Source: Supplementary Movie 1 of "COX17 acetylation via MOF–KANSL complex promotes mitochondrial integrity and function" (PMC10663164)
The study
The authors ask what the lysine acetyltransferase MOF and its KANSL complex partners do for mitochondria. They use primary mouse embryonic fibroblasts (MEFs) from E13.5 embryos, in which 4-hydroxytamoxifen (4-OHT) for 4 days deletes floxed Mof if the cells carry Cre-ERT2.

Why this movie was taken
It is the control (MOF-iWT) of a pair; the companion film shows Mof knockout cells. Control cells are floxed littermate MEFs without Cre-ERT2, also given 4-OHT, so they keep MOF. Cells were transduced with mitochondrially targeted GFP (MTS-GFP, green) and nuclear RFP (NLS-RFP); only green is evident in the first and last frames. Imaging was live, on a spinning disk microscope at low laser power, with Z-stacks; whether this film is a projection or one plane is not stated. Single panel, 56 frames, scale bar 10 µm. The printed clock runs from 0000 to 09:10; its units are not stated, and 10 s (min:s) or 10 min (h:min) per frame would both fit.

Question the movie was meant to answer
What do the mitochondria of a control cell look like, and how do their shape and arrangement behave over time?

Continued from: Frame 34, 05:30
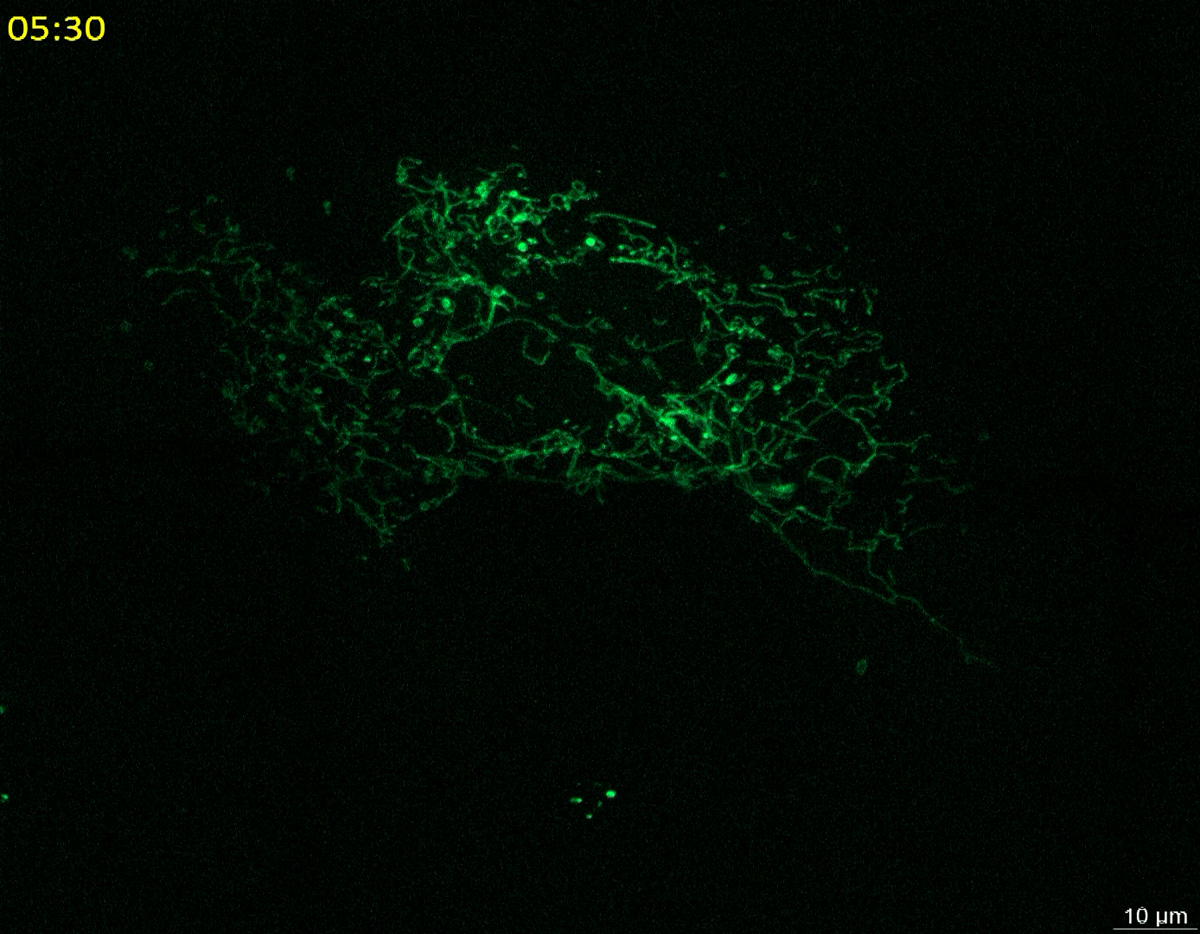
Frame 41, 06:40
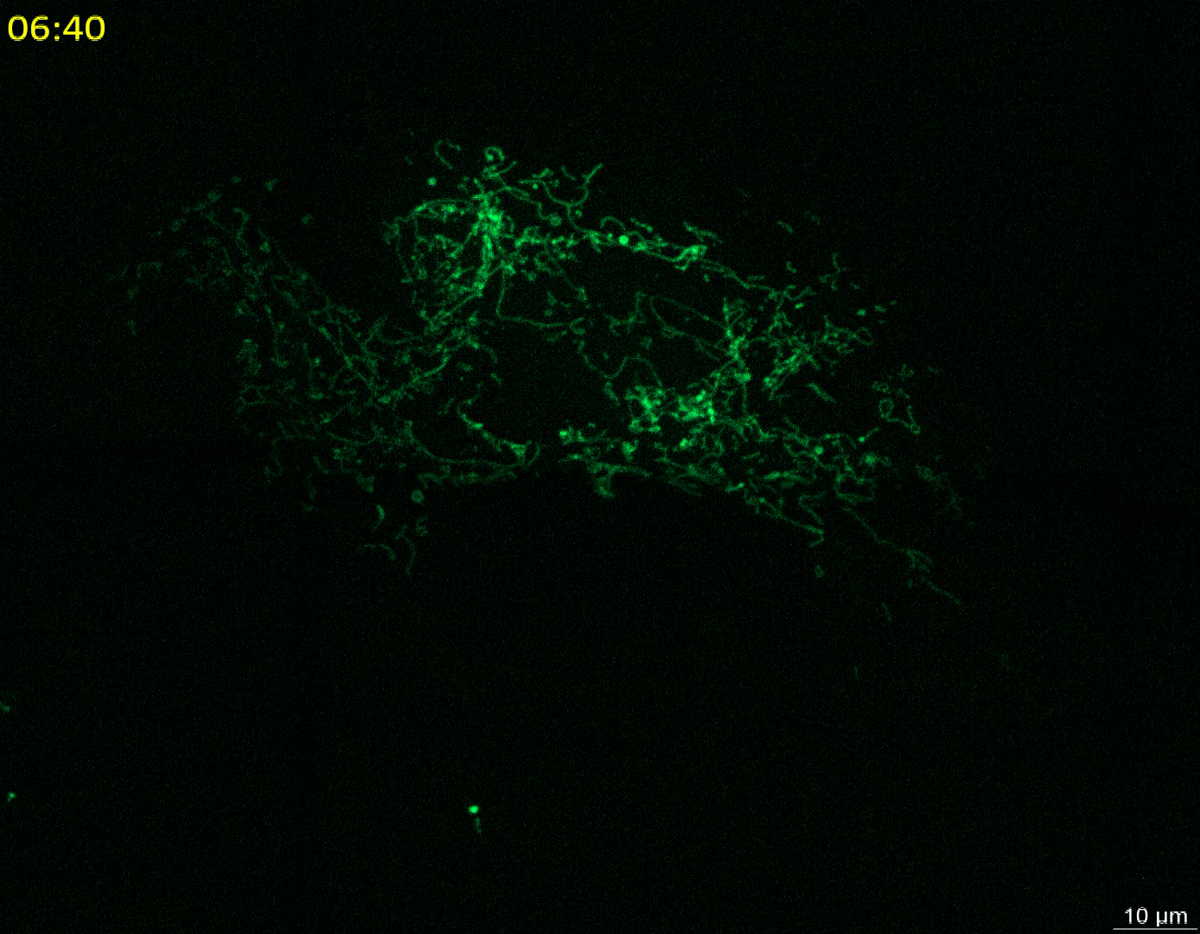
The cell breaks its long tail thread into pieces and partly rebuilds it, while reforming a thin crossing over the cleared centre. The thread first separates from the mitochondria behind it, persists alone for about 20 min, then gives way to short rods before a fainter line of about 18 µm reoccupies the route. Tension or fission followed by motor-driven re-extension fits this order. In the centre, the free-ended branch falls into short pieces, then thin tubules span toward the junction. An angular tubule descends from the strand by 06:10 and is still there now, about 16 µm long and ending short of the far side, so some of these extensions outlast several clock steps.

The upper-left tubules come to radiate from one bright focus, possibly near the centrosome. A bright sphere stays on the upper rim while tubules beside it align into a straight cable and then loosen, so the apparent detachment at 05:30 may have been only temporary.

The concave-edge bundle, continuous until recently, now has a gap of about 3 µm, and junction mitochondria are clumped. Short pieces are more evident, but long tubules remain.

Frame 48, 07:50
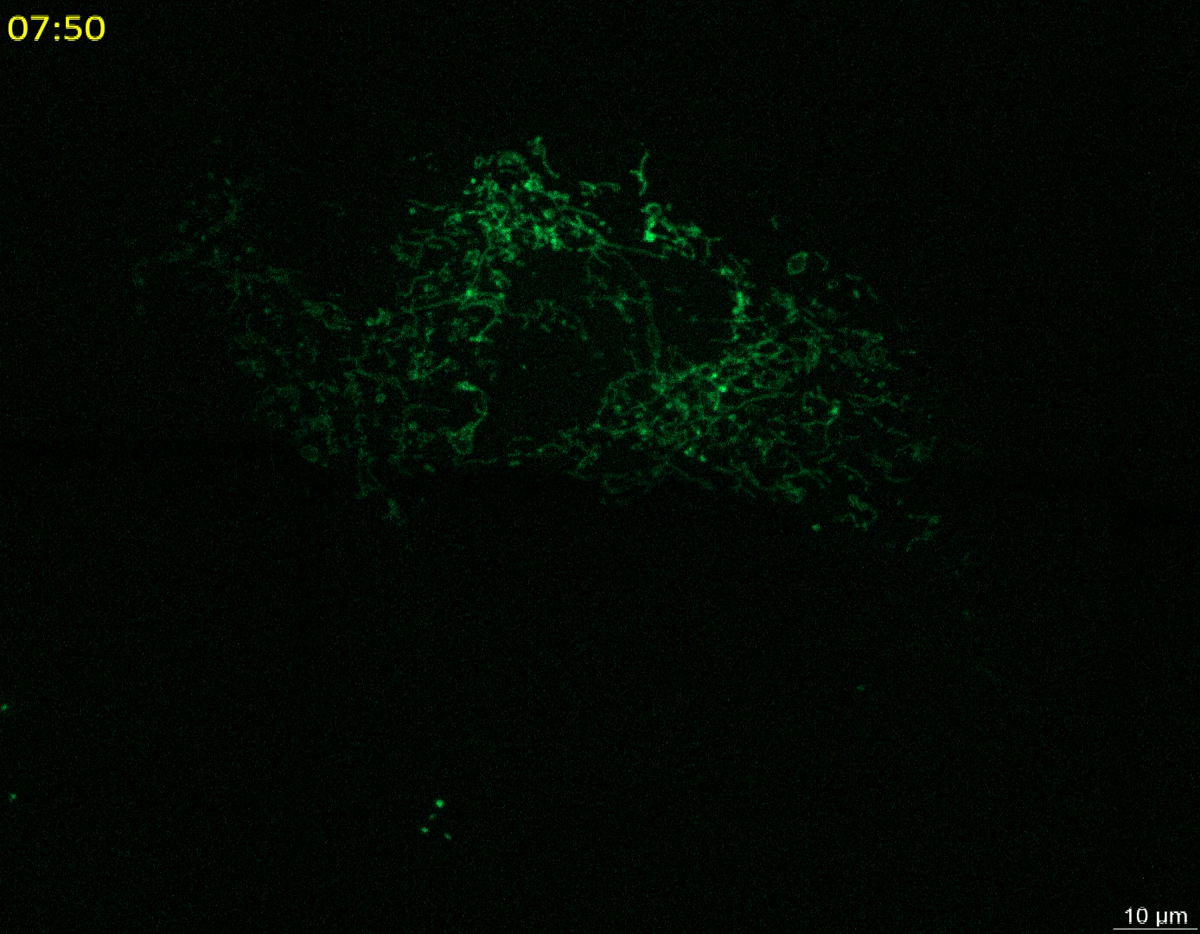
The cell gathers its mitochondria into a ring-like mesh around one cleared centre and pulls them back from both lower ends. The radiating upper-left tubules give way to a looser tangle, and the junction clump spreads into a broad meshwork. This layout favours a single nucleus in the centre, though that remains a guess.

Thin links still come and go. By 07:20 two long tubules run from the upper rim toward the junction; they break into shorter pieces, and now an arc of about 16 µm makes the crossing. The upper-rim cable straightens, then loosens and breaks into clumps. A thread reaches into the tail at 07:30 but is gone by 07:40, with a ring near its base. Fission, retraction or curling after lost tension could each explain this.

Short, curly pieces and rings are now common, but this is the end of a gradual change. Around the centre, stretches between branches or crossings average about 1.5 µm, against about 1.6 µm by 06:40 and 2.1 µm in the first hour. The signal is also dimmer, so single faint tubules may be missed, but dimness alone does not account for the trend. Reduced tension or imaging stress could contribute. In uncoupled fibroblasts, mitochondria shorten without fission into dented spheres that look like rings (PMC5762872), so the rings here need not be fused loops.

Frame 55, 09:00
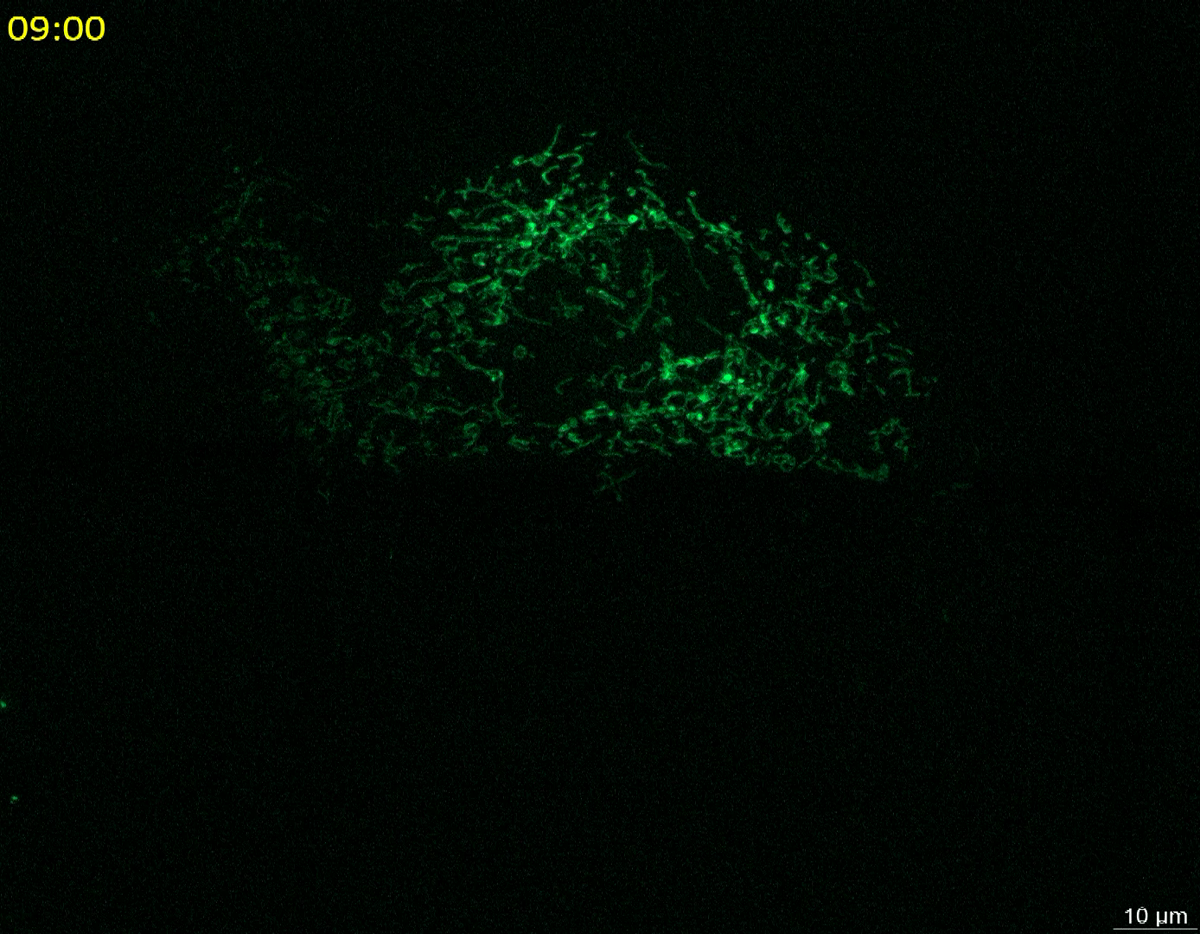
The cell reorganises its mitochondria into shorter, separate tubules around the cleared centre, and crossings still form only briefly. The 07:50 arc is gone by 08:00. A smooth tubular rim then lines the centre's far side at 08:10 to 08:20, and by 08:40 a diagonal reaches the junction. Both later break up, leaving short rods and a small ring across the centre. Fission or lost tension could explain this, though some tubules may have left focus.

One angular tubule of about 10 µm near the concave edge apparently persists throughout, bending and straightening, so turnover is uneven. The compact upper-left tangle opens after 08:40 into straighter, near-parallel tubules that fan outward, probably along microtubules. Mitochondria also withdraw farther from the tail side, perhaps as the unseen cell edge retracts. Their lower margin now looks unnaturally straight because it lies along a join between image tiles, where signal is weakened, so the last part of this withdrawal is uncertain.

The signal is now brighter and sharper, yet tubules longer than 10 µm remain scarce, so dimness alone does not explain the shortening noted at 07:50. Most mitochondria are still tubular, not dots, which argues against complete fragmentation.

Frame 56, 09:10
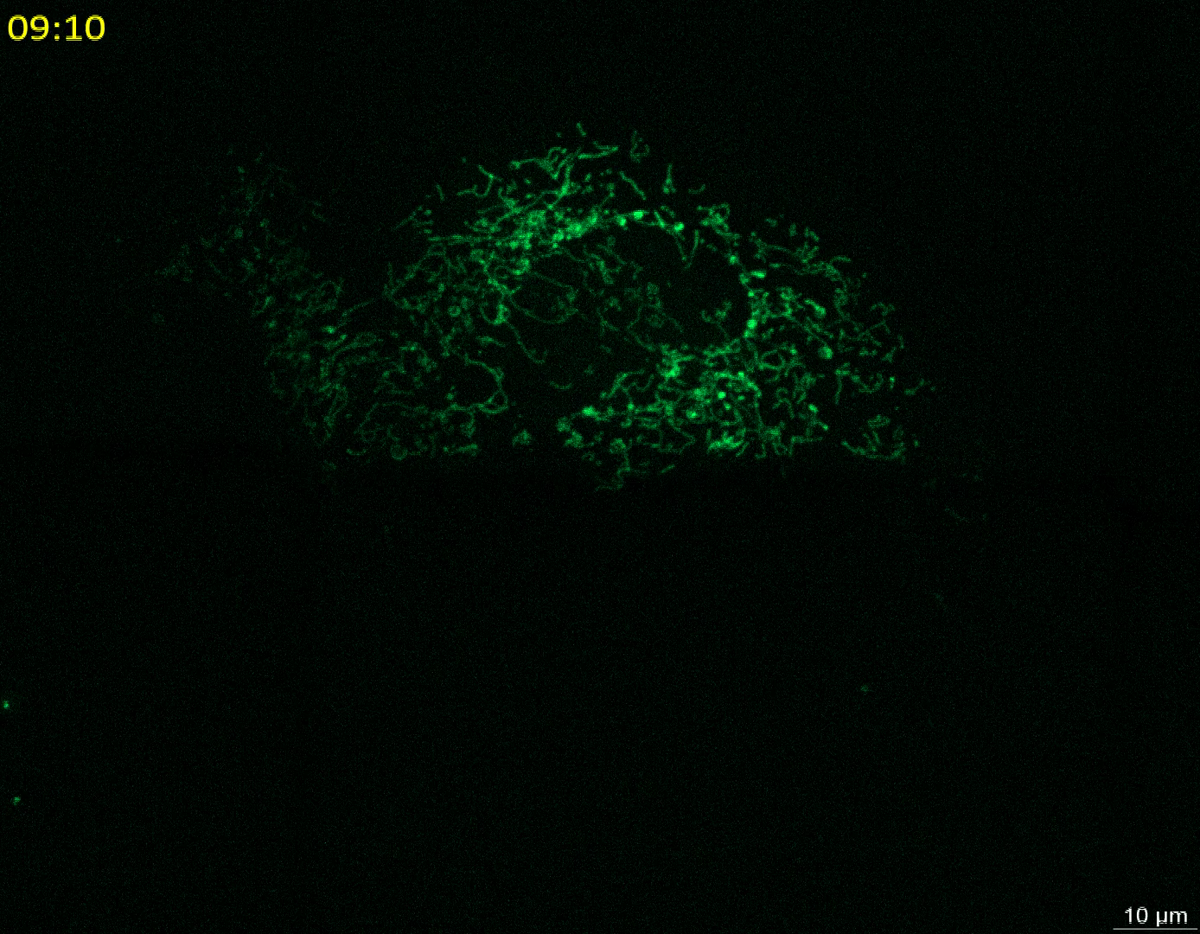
The control cell draws mitochondria back into a smooth, beaded rim around the upper and right sides of its cleared centre, an arc about 20 µm across. The faint haze is stronger inside this rim than in the lower left part of the clearing, which strengthens the guess of a single nucleus there, although NLS-RFP is still not visible. The bright beads may be swellings or tubules seen end-on.

The short rods across the centre have mostly given way to thin, curved tubules, one roughly 12 µm long, reaching in from the left side. Extension or fusion could explain them, so elongation remains possible. The fanned upper-left tubules are again packed along the rim, making that opening brief. The angular tubule near the concave edge apparently persists, now bowed, but a gap with one isolated clump interrupts the bundle beside it.

The film therefore ends with a motile, mainly tubular population, shorter and more tangled than at the start. Its centre lies about 11 µm farther from the tail and concave side than at 0000, a slow shift of roughly 1 µm per hour if the clock reads h:min, probably cell migration. This control drifts in both shape and position, so knockout cells should be compared at matched times; one cell cannot show whether the drift is typical.

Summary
This MOF-retaining fibroblast kept its mitochondria mainly tubular while continually rearranging them. MTS-GFP reports matrix shape. In mammalian cells generally, fusion, fission and microtubule-based motors set that shape, but none of these was labelled here. At 0000, long tubules bordered two cleared regions and ran in parallel along the concave edge. Within one clock step few could be matched, which fits h:min. Links across the cleared regions then formed and vanished repeatedly: several spanned at 50, were lost by 01:10 and partly returned by 01:20. The concave-edge bundle alternated between straight and curled (curled at 02:00, straighter at 03:20, broken up at 04:20). A thread of about 30 µm entered the tail at 05:30 and later broke into pieces. Two slow trends ran underneath. The population moved about 11 µm away from its tail and concave side across the whole film, and tubules shortened gradually, mostly between about 02:00 and 07:00. By 09:10 a shorter, more tangled population surrounded one cleared centre, probably the nucleus.

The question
The movie answers this partly. It clearly shows tubular mitochondria, many longer than 10 µm, in an interconnected-looking layout at 0000, 50 and 02:00. They extend, bend, cluster and lose contacts between successive frames, yet a mitochondrial mesh around a cleared centre lasts for hours. Stretches between branches or crossings around the centre average about 2.1 µm in the first hour and 1.5 µm in the last, without complete fragmentation; fading of the signal alone does not explain this. Fusion and fission rates remain unresolved, because overlaps, focus changes and the interval between frames obscure individual events. Cristae, respiration and membrane potential are not visible. The companion knockout cell ends with mostly short rods and dots, but its mitochondria also shorten during filming, so matched times matter. One cell of each kind cannot define normal behaviour or show what MOF does.

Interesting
1. Crossings recur along similar routes (50, 01:20, 04:20, 05:30), although most of the tubules do not last. Stable microtubule tracks could guide them. Recurrence is fairly certain, the cause is not. Co-imaging microtubules, then mild nocodazole, would test this; photoactivated matrix GFP would separate fusion from overlap.

2. A round, bright swelling stayed near one link from about 30 to 04:20 while its connections changed. It could be a local matrix swelling that resists remodelling, or an anchored site. Hollow bulbs on other tubules lasted only one frame (03:00), so swellings differ in stability. Persistence is moderately certain, identity after 04:20 is doubtful. Faster volumetric imaging with a membrane-potential dye, then correlative electron microscopy, would tell; in uncoupled fibroblasts such microscopy showed that most "rings" were dented spheres formed without fission (PMC5762872).

3. Shortening ran alongside withdrawal from the tail: the share of signal beyond the starting level of the concave edge fell from about 25% at 0000 to 6% by 05:30 and almost none at 09:10. The end of this is less certain, because the margin then lies on a join between image tiles. Lost cell tension could alter mitochondrial shape, or imaging stress could act on it directly; similar drift in the knockout film is compatible with stress. In dye-stained fibroblasts, light alone can reshape mitochondria (PMC11853634), although that effect needed red dyes. The association is moderately certain, causation unknown. Labelling the cell edge, comparing lower light doses and fixing cell shape on micropatterns would separate these.

